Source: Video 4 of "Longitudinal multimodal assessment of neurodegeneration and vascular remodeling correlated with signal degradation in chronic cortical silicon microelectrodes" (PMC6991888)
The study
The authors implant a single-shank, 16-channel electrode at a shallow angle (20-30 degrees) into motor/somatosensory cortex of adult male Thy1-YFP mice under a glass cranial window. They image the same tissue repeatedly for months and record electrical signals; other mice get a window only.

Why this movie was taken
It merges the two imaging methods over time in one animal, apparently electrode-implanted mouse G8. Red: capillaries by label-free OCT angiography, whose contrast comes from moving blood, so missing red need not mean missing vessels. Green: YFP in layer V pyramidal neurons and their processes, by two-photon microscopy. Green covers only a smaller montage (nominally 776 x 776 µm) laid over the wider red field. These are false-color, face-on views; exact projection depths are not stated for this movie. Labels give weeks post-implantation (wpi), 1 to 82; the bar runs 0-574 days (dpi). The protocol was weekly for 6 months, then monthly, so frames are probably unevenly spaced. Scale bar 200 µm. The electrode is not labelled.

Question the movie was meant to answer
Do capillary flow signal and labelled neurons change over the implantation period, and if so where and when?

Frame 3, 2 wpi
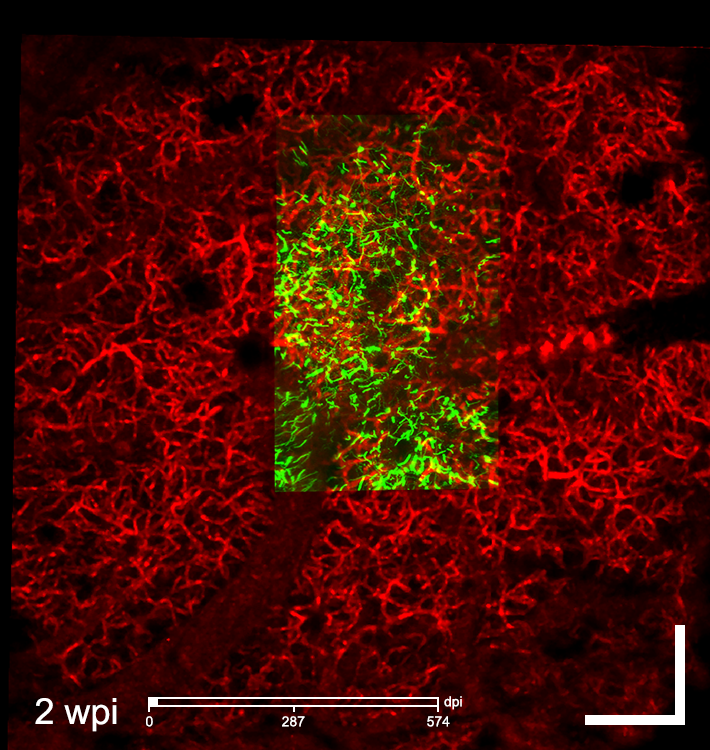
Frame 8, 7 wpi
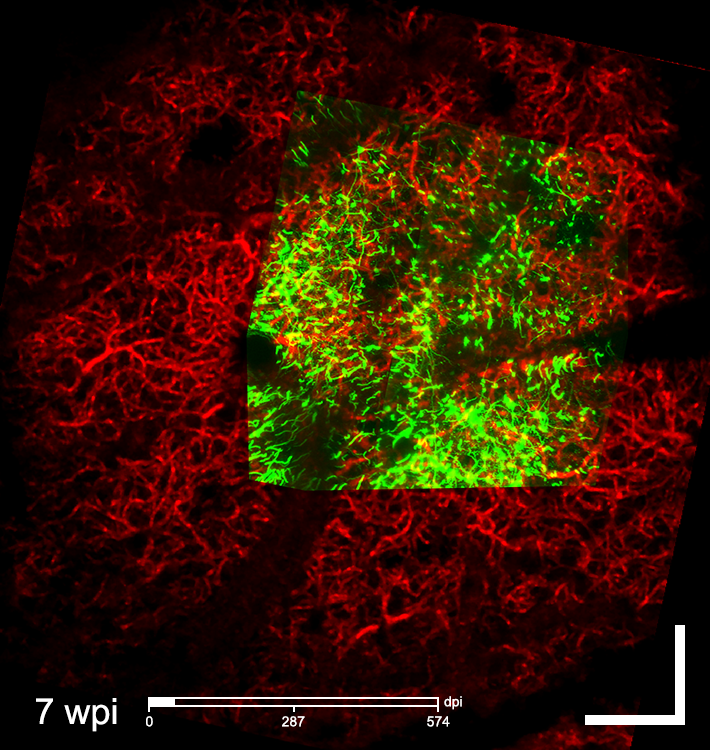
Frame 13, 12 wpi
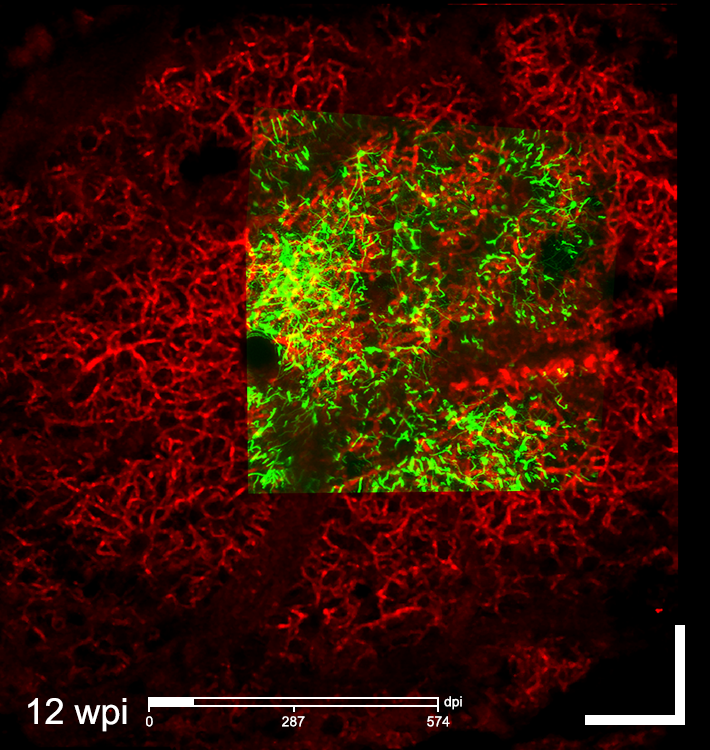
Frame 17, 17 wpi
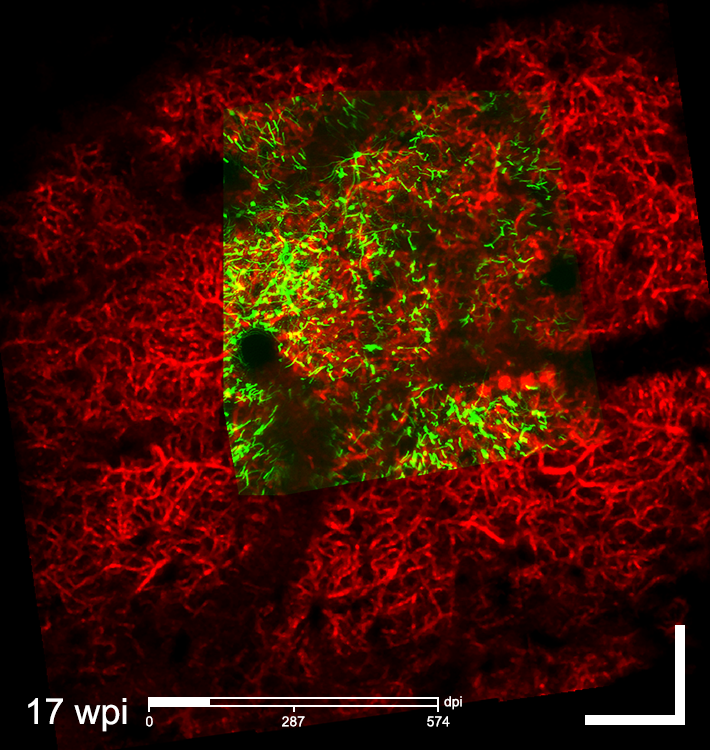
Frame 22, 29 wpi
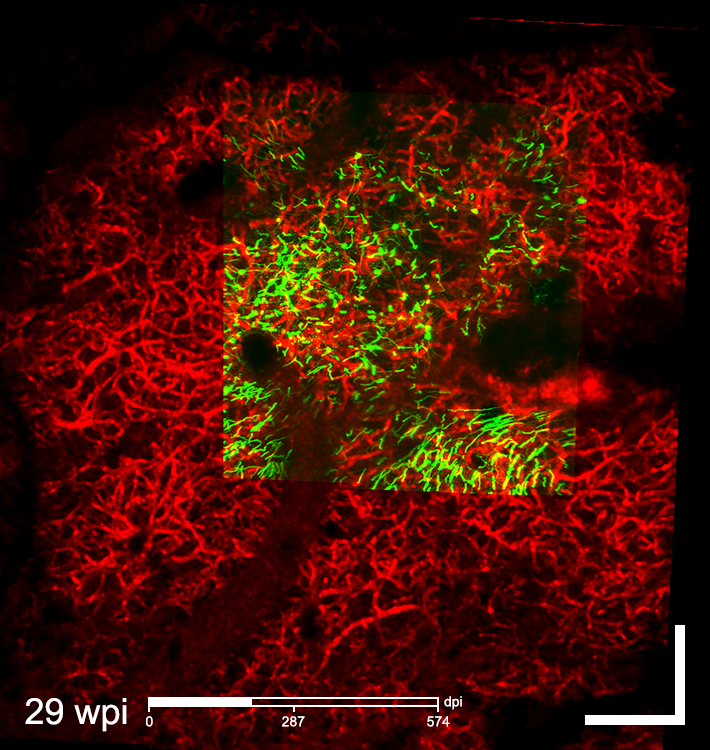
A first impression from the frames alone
Two overlying shadows drift the same way as the contacts, so the cortex may be sliding under a fixed implant and window. Seen: the notes track one round shadow moving toward the shank. A second dark spot near the upper margin, which they do not track, also seems to move in roughly the same direction (about 150 µm from 3 to 42 wpi, my estimate), and both slow with time. The contacts shift the same way, while the dark spot at the large vessel stays put. Inference: the images are presumably aligned on cortical vessels, and shank and glass are both anchored to the skull. The cortex may therefore be moving relative to the skull, rather than the electrode migrating. The two spots move by different amounts, so a contracting or sliding meningeal sheet is an alternative. Either would give a single slow mechanical cause for contact drift and tilted dendrites.

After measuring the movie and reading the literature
Shadows above the cortex creep for months
In one electrode-implanted mouse, two dark shadows cast from above slide about 320 and 180 micrometres across steady brain capillaries over 40 weeks, by different amounts from each other and from the electrode, and one similar shadow creeps in a mouse with no electrode, so a single rigid slide of the brain under a fixed skull does not explain it.

The mouse has a glass window over its cortex and an electrode beneath it. Of nine long-lived dark spots in its capillary images, two drift. Shadow A, near the shank, moves 322 µm between 2 and 42 weeks and shadow C, at the upper margin, 176 µm, both left and down, fast at first and then slowly. The other seven spots move 43 µm or less, and well-matched capillary blocks stay within about 8 px. Capillaries hidden by C return in the same place when it moves on, so C lies above them; for A this recovery is weak.

The reader's favoured idea was that cortex slides beneath one fixed skull, glass and electrode. That single rigid frame fails. A and C converge by 11%. The best rigid fit would carry the shank about 340 µm, but by 25 weeks its edge has moved about 58 µm, against 272 and 157 µm for the shadows. Later shank values are confounded by the swelling shown in Fig. S4. The authors' own trace has the tip moving right and down, not left and down.

A window-only mouse supplies a control. One shadow there creeps about 330 µm across the whole movie. Over frames 8-23 it moves about 164 µm while skull-side patches move 4 px or less at the left and top; skull slip relative to cortex is 0-40 µm depending on the patch. Drift does not need an electrode. It is not general: another window-only mouse (0 of 21 tracks) and electrode mouse G18 (0 of 10) show none above 100 µm. So it is seen in 2 of 4 animals.

What carries the spots is untested. I favour a creeping, deforming layer of dura or tissue under the glass, which matches the reader's alternative. But one expected cause failed: in the window-only mouse the shadow moved about 144 µm before the regrowth front advanced. Session-to-session steps of A and C correlate only weakly (0.33), so loose debris under the glass remains a serious rival.

Electrode migration is already published in Fig. S2. Figs. S1 and S4 show the shadows without comment, and a short literature search found no report of their drift. Whether they share a cause with the shank is open: their curves correlate at about 0.9, as any two rising curves might. OCT cross-sections placing each spot in depth, with bone, glass and shank followed together, would decide.

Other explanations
1. Rigid slide of cortex under one fixed skull/glass/shank frame: about 5%. For: common downward sense and slowing. Against: the A-C fit needs 11% shrinkage and predicts about 340 µm of shank motion; Fig. S2 has the G8 tip going right and down, shadows go left and down; skull-side patches nearly fixed in the window-only mouse.
2. Small cortex-skull slip plus independent movement of the spots: about 17%. For: shank and shadow curves correlate 0.92 (A) and 0.90 (C), though any rising curves would; up to 40 µm slip against one of two cortical patches in SD001, and the bottom patch moves 10 px (40 µm) down by frame 26.
3. Debris, cells, clot or bubble moving in the gap under the glass: about 22%. For: only 2 of 9 and 1 tracked spots drift, at different speeds; 2 of 3 other animals show none; step correlation only 0.33. Against: persistent blobs, similar direction, steady deceleration.
4. Registration, tilt or spot misidentity: about 1%. 7 of 9 spots stay put in the same frames; a 320 µm parallax at about 300 µm depth would need about 47 degrees (inference).

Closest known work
Nearest: PMC6991888 (source; opened by keyword, figures viewed). Same animal; reports electrode migration, dura/bone regrowth and shadowing. New here: lateral drift of overlying shadows, its size and slowing, and its presence without an electrode.
PMC7011942 (opened by keyword): OCT angiography and optical-flow tissue displacement during electrode insertion; hours, cortex, no covering-layer drift.
PMC8756486 (opened by keyword): electrode plus window for 6 months; regrowth only as an optical problem.
PMC9500537, PMC4901295, PMC4139652: abstracts seen only, not opened; no drift in the openings shown.

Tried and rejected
Measurements against my reading: the regrowth-push timing failed, so my earlier directional argument is withdrawn; step correlation between shadows only 0.33; capillary recovery behind A weak; 2 of 3 other animals lack drift; SD001 shows possible skull slip of up to 40 µm against one cortical patch, and its bottom patch moves 40 µm.
Failed or unusable: first automatic track of A locked onto the image edge and was redone with seeds; contact centroids too variable, so the shank edge was used; green channel shows no clear dip at A; SD001 hole match hit the crop edge, and its thresholded craniotomy edge was noisy; skull patches after SD001 frame 26 match poorly. Days 1-4 excluded because spot identity is ambiguous.

